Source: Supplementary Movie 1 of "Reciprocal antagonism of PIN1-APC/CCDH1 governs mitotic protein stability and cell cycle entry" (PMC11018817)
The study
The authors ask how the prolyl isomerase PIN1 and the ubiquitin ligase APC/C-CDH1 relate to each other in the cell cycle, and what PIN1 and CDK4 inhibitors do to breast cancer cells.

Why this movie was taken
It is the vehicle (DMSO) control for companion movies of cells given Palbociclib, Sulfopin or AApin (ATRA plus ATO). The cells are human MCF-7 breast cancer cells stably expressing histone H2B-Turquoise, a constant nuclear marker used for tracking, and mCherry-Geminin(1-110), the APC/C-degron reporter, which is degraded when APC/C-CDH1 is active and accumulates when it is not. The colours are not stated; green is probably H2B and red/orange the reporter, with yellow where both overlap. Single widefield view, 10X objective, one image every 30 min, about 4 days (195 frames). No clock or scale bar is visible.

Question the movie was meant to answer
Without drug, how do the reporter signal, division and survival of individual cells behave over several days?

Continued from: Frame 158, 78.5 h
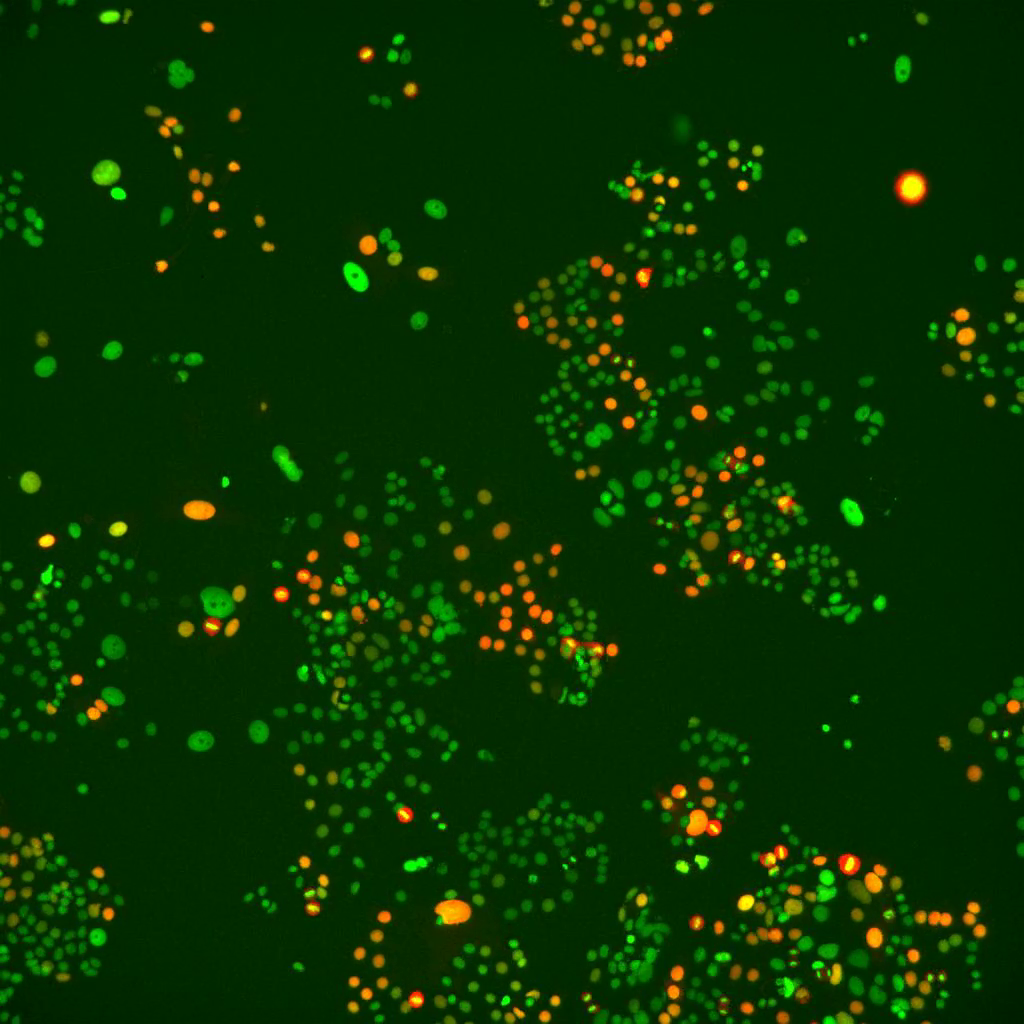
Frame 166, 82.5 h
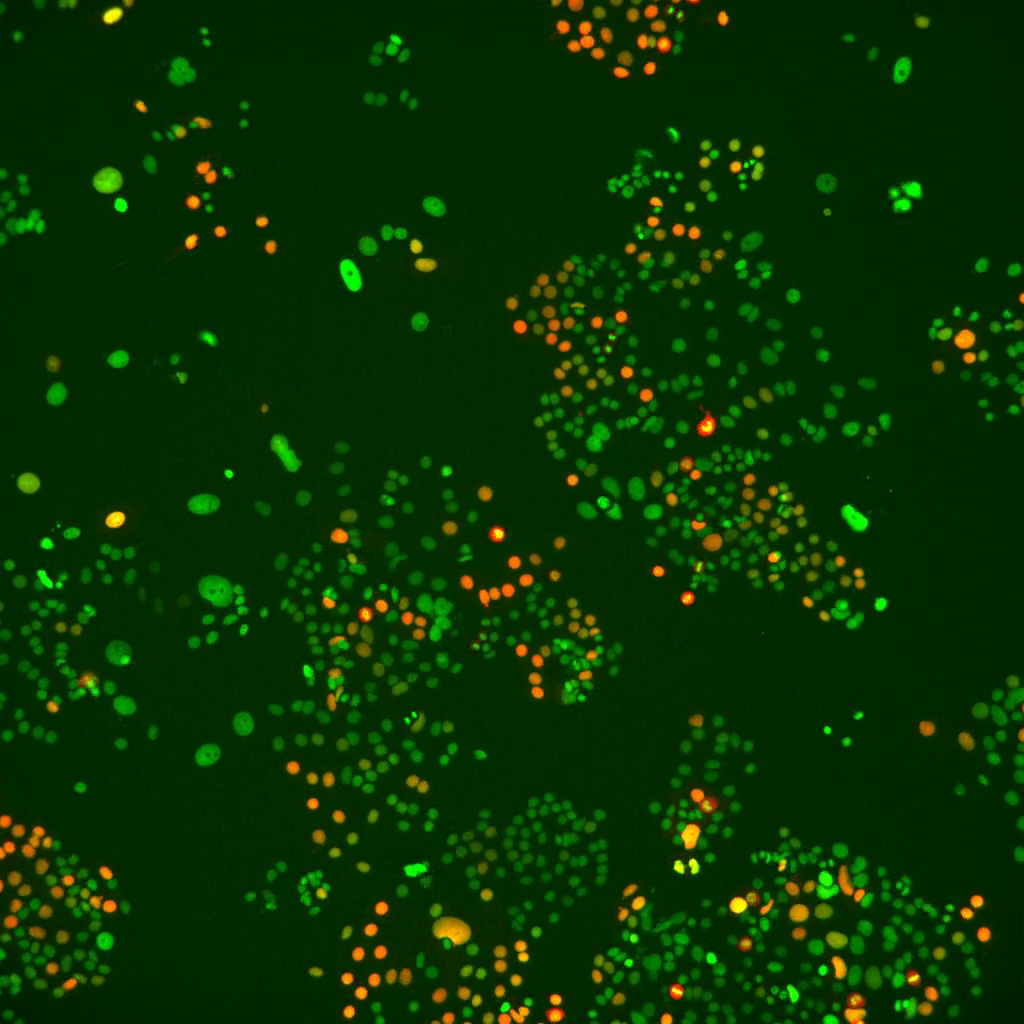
Large cells again take two different routes out of S/G2, while small cells divide promptly. The elongated, isolated nucleus left of the central colony was still reporter-rich at 79.5 h, had lost about half its reporter by 80.5 h and almost all by 81.5 h, and is now a single interphase nucleus. It is another strong candidate for mitotic skipping through APC/C-CDH1 activation in G2. A second isolated nucleus, higher in the field, faded in the same way between about 79 and 82 h. The upper-right large cell instead stayed rounded with high reporter until 81.0 h, then left clustered, reporter-low H2B bodies by 82.0 h. After about 3.5–4 h in mitosis, multipolar exit is likely, though death remains possible.

By contrast, small cells in the reporter-rich column went from plates at 80.0 h to reporter-low daughters by about 81.0 h, and several reporter-poor cells of the family above the bottom ring separated chromatin at about 79–80 h. The original giant stays low and undivided, though its reporter-rich neighbours have been replaced by small, reporter-low nuclei. The large nucleus in the bottom ring looks slightly dimmer, possibly an early decline. The bottom-left colony continues to refill along its outer edge and interior.

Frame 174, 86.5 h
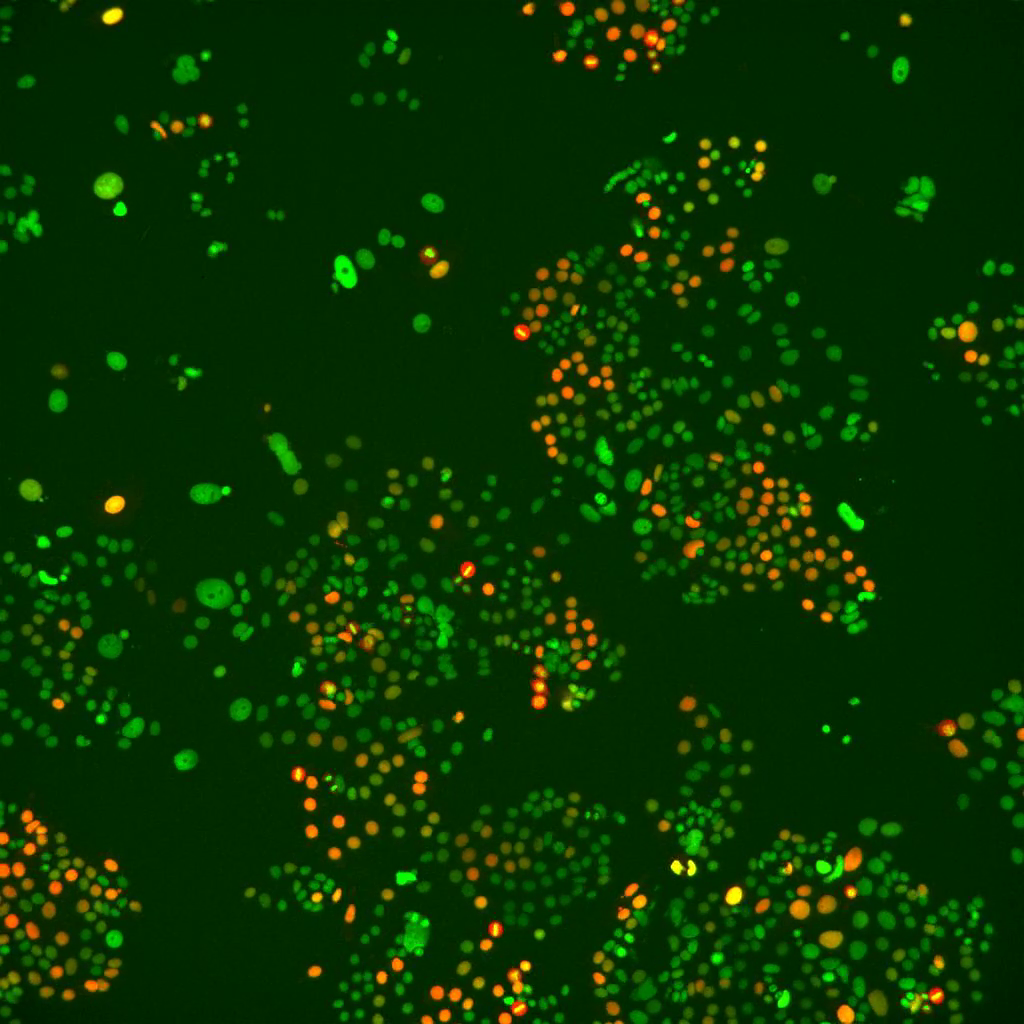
The large nucleus inside the bottom ring has switched APC/C back on without visible mitosis. Its reporter fell steadily, to about half by 84.0 h and almost nothing by 85.5 h, and never filled a rounded cell. One large H2B mass remains, now irregular, so mitotic skipping through APC/C-CDH1 activation in G2 is likely. A second large nucleus, in the cluster above the lower-right colony, lost reporter similarly over 84.5–86.5 h and is another candidate. One small nucleus at the edge of the central colony also faded over about 82–85.5 h without dividing, so the route is not confined to giants.

Small relatives still divide normally. In the lower central colony, one cell went from a plate at 86.0 h to two reporter-low daughters by 86.5 h while its neighbour stayed at metaphase. The reporter-rich upper-left column has become small, reporter-low nuclei.

The H2B bodies left by the upper-right large cell have spread into a cluster of larger nuclei, favouring multipolar exit over death. The reporter-low family above the bottom ring is beginning to refill, and the one below the upper-right colony is filling further. The original giant remains low.

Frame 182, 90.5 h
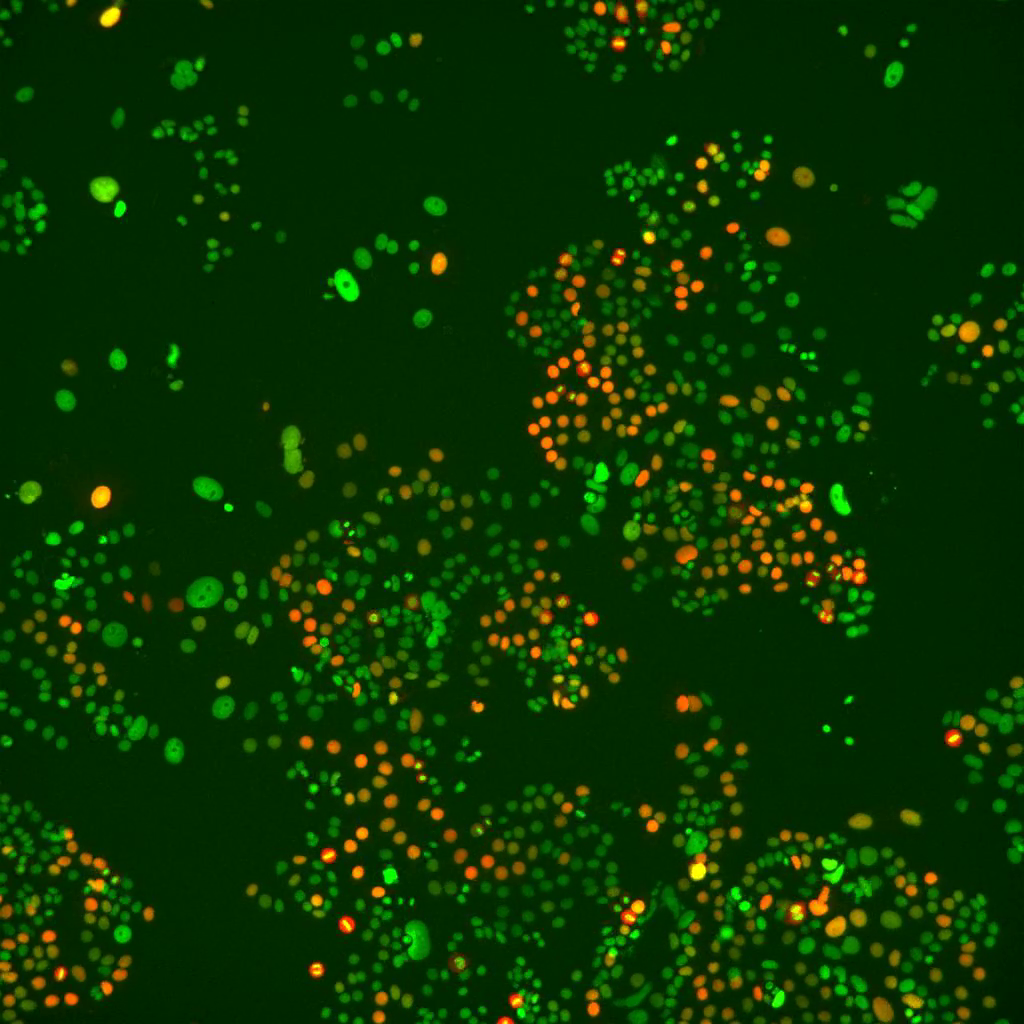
The colonies are resetting and refilling APC/C reporter at full pace near the end of the control. The bottom-left colony, largely reporter-rich at 86.5 h, had plates by 87.0 h and now holds many small reporter-low nuclei, while the rest are still reporter-rich and some in mitosis. Its previous mitoses were spread over about 68–77 h, with the cells along its outer margin among the earliest, so the interval fits a cycle of roughly 16–19 h rather than a common reset, although single lineages were not traced. The top-edge family has mostly divided too. In the lower central colony, one chromatin pair separated with reporter still present at 90.0 h but was reporter-low by 90.5 h, so clearance again follows anaphase quickly.

The opposite switch is slower: the left edge of the upper-right colony fills further as the family below it enters mitosis. Two large nuclei beside that colony gained reporter gradually, so large size does not enforce lasting APC/C-CDH1 activity.

One large lower-right cell opened its nuclear envelope at 88.0 h, held a plate at 88.5 h and had separated chromatin at 89.0 h with reporter-low nuclei by 89.5 h, so it probably divided. The original giant and the bottom-ring nucleus stay low and undivided.

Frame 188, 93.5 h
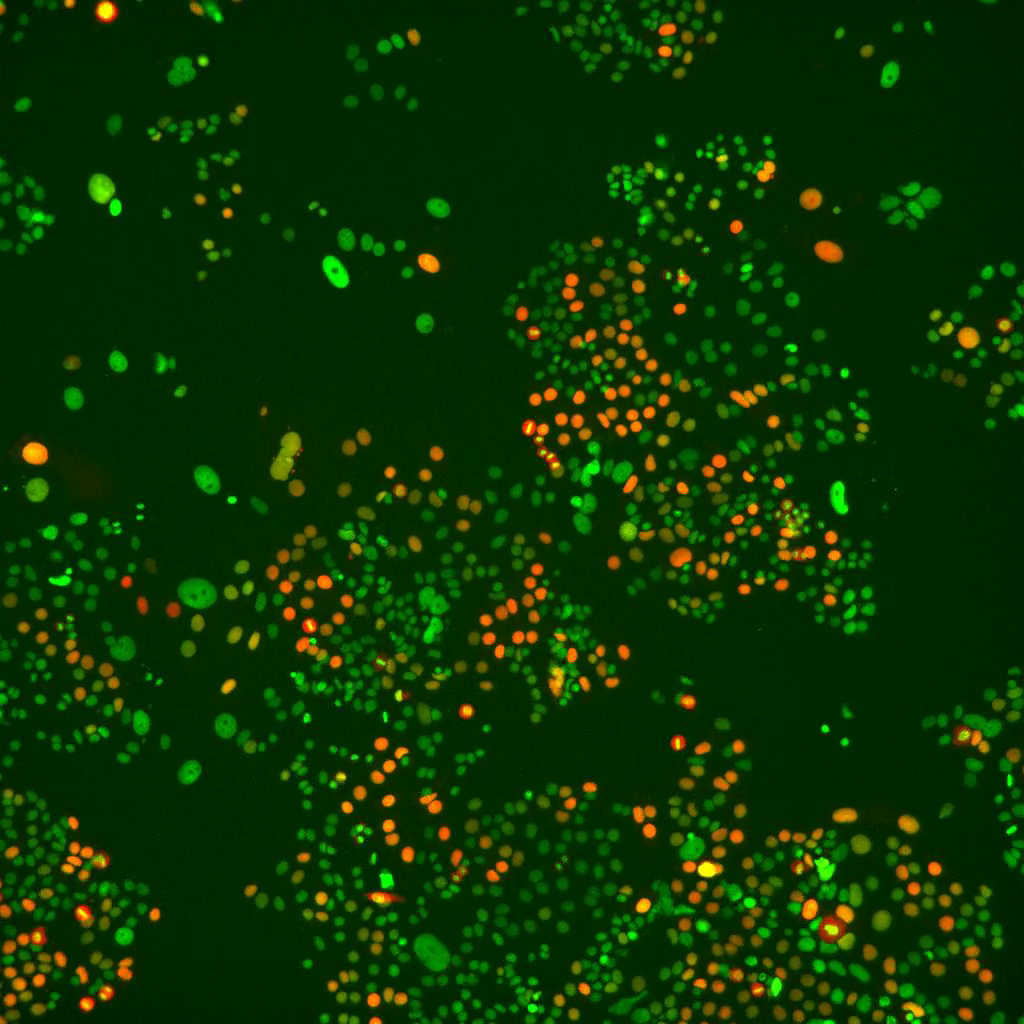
Families that entered mitosis earlier are completing their APC/C reset, while several large cells are only now reaching division. The top-edge family has lost most of its remaining reporter-rich nuclei, and the reporter-rich lower edge of the upper-right colony has given way largely to small, reporter-low nuclei. In the lower central column, two neighbours that had rounded up by 91.5 h were replaced by reporter-low nuclei by 92.5 h, so Geminin clearance remains rapid late in the control.

The left edge of the upper-right colony is still reporter-rich, but plates have appeared along its margin. A large lower-right cell and the isolated upper-left one now hold reporter around compact H2B; both have entered mitosis, with outcomes still open. The two large nuclei beside the upper-right colony gained more reporter without dividing.

The upper-right cluster, probably multipolar products, persists reporter-low over 11 h later, suggesting survival but perhaps prolonged G1 or arrest. The original giant also remains low and undivided.

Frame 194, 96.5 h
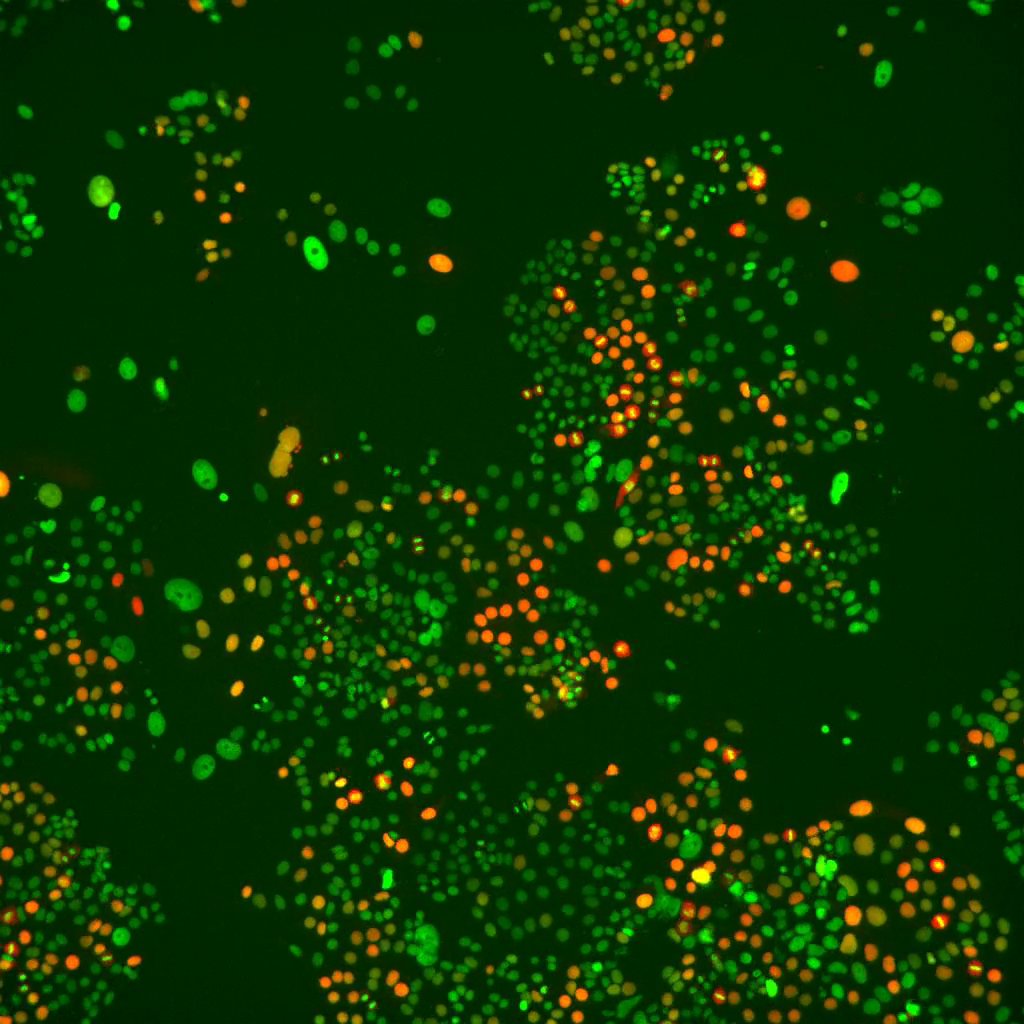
The reporter-rich side of the upper-right colony is dividing as a loose wave, showing that the untreated cells still switch APC/C on vigorously at the end of the control. The margin cells holding plates at 93.5 h left small, reporter-low nuclei by about 94.5 h. Successive neighbours then rounded up, and by 96.0–96.5 h many interior cells held plates or separating chromatin. This inward order probably reflects shared ancestry and slightly different starting phases, although an effect of crowding cannot be excluded.

The two large cells left open at 93.5 h have exited mitosis. The upper-left cell had two compact, reporter-low H2B masses at 94.5 h, with some reporter left in material beside them, and two separate nuclei at 95.0 h, so it apparently divided after about 1 h in mitosis. The lower-right one gave way to reporter-low nuclei among its neighbours, where segregation cannot be judged.

The top-edge family is already refilling. So is the lobed nucleus left of the colonies, the product of the failed mitosis at 63–66 h: it has spread and gained reporter over recent hours, so that cell survived and probably re-entered S phase. The two large nuclei beside the upper-right colony stay reporter-rich and undivided. The probable multipolar products persist reporter-low over 14 h after exit, so prolonged G1 or arrest now looks likelier.

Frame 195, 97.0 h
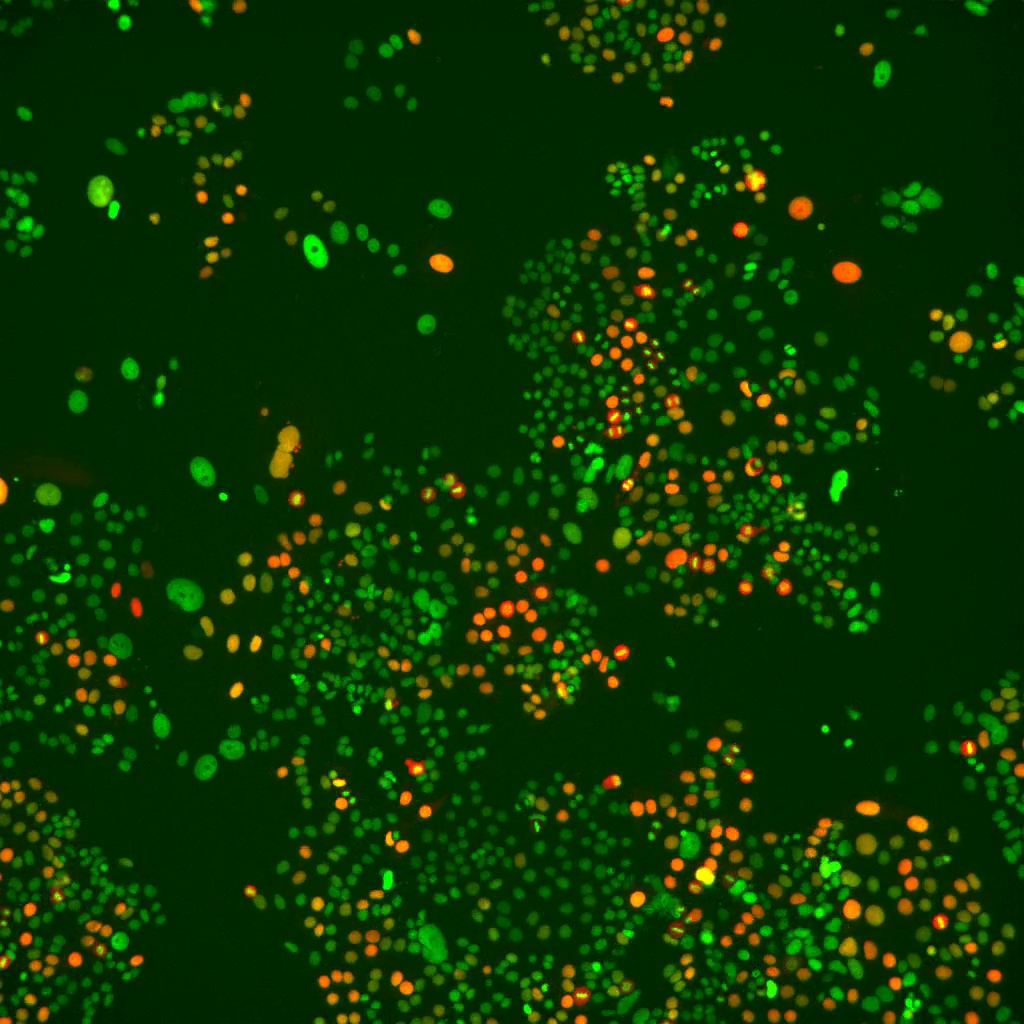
The control ends with APC/C switching still vigorous: neighbouring cells move into and out of mitosis within this last 30 min. In the upper-right colony the wave continues, as several plates have given way to close chromatin pairs with only traces of reporter, while cells beside them now hold plates. Just below, a pair separated at 96.5 h with reporter throughout has been replaced by reporter-low nuclei, so clearance again follows anaphase quickly. Two reporter-rich neighbours at the top of the central colony entered mitosis almost together, and an elongated mitotic cell has become rounder around its plate. A few reporter-low cells also show anaphase bars or a plate, supporting the poor-expression caveat.

Most of the central reporter-rich group is still in interphase, and the two large nuclei beside the upper-right colony remain undivided. Over four days, dividing untreated families therefore repeat slow accumulation and abrupt reset, roughly every 17–20 h. The whole population, from about 130 to about 1,300 nuclei, doubles only every 28–30 h, as expected if some cells pause, skip mitosis or leave the cycle. Widespread death is not evident; multipolar exit appears mainly in large cells, and mitotic skipping mostly, but not only, in larger nuclei.

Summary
Two opposing states of APC/C-CDH1 drive the cycle in these cells. When the ligase is active, in G1 or quiescence, mCherry-Geminin stays low. When CDK activity and EMI1 shut it off (known from other work, PMC7576148), the reporter builds up through S/G2 until APC/C destroys it at mitotic exit. At 0 h the field held sparse, unsynchronised cells, about 130 nuclei; by 97 h there were about 1,300 in crowded colonies, a doubling time of 28–30 h that did not lengthen with density. Accumulation took about 6–12 h, whereas mitotic clearance took about 0.5–1 h and followed chromatid separation (24.5–25.0 h). Relatives stayed close in timing. The central colony reset near 25 h, refilled by 43 h, and was mostly reset again by 48.5 h, while other families did so in other phases. A minority left this route. The giant, reporter-rich from 0 to 35.5 h, lost reporter by 39 h without dividing and stayed low. Others passed through slow or multipolar mitoses.

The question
Without drug, most cells repeatedly accumulate reporter, divide and reset, and divisions continue to the final frame. Followed families divide about every 17–20 h: one divided near 1, 18–20, 37–41, 55–61 and 73–80 h, and the giant's neighbours at about 7, 27, 45–50 and 62–63 h. The longer population doubling time implies that many cells pause or stop. Reporter behaviour and continued division are answered clearly. Survival is answered only partly: growth shows no widespread death, but there is no death marker, and rounded cells lost at 25.0 h probably detached during handling, since the Palbociclib movie shows the same brightening at that time. Single-cell statistics need tracking. Low reporter cannot separate G1 from quiescence, and some lineages divide with little visible reporter. Drug effects and PIN1's role need comparison with all companion movies.

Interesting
First, about fifteen nuclei, mostly larger than the median, lost reporter gradually over about 2–4 h without visible mitosis, from about 11–17 h onward (the giant, 36–39 h; others near 30–35, 64–66, 79–82 and 82–86 h). This is slower than mitotic clearance and could be G2 exit through premature APC/C-CDH1 activation, as after DNA damage elsewhere (PMC5418196). I am confident of the loss, less so of its cause. Imaging every 5 min with p21 and CDK2 reporters, then CDH1 or p53 knockdown, would test it.

Second, abnormal mitosis did not block APC/C or always end cycling. A four-armed figure became four reporter-low masses between 69.0 and 69.5 h. Products of a three-way exit at 31–32 h refilled, and two nuclei among them entered another mitosis at 59 h; the lobed nucleus from a failed mitosis at 63–66 h was reporter-rich by 97 h. Yet the upper-right cell's products stayed low for over 14 h. Confidence is moderate; tubulin and centrosome labels plus EdU would test it.

Third, one family contained reporter-rich and reporter-poor members, and the poor ones still divided in successive rounds (19–20, 39–41, 58.5–61.5 and 78–80 h). Silencing or uneven expression of the reporter, partly inherited, is my guess; sorting and a second APC/C substrate would test it. It warns against scoring every low cell as G1-arrested in the drug movies.

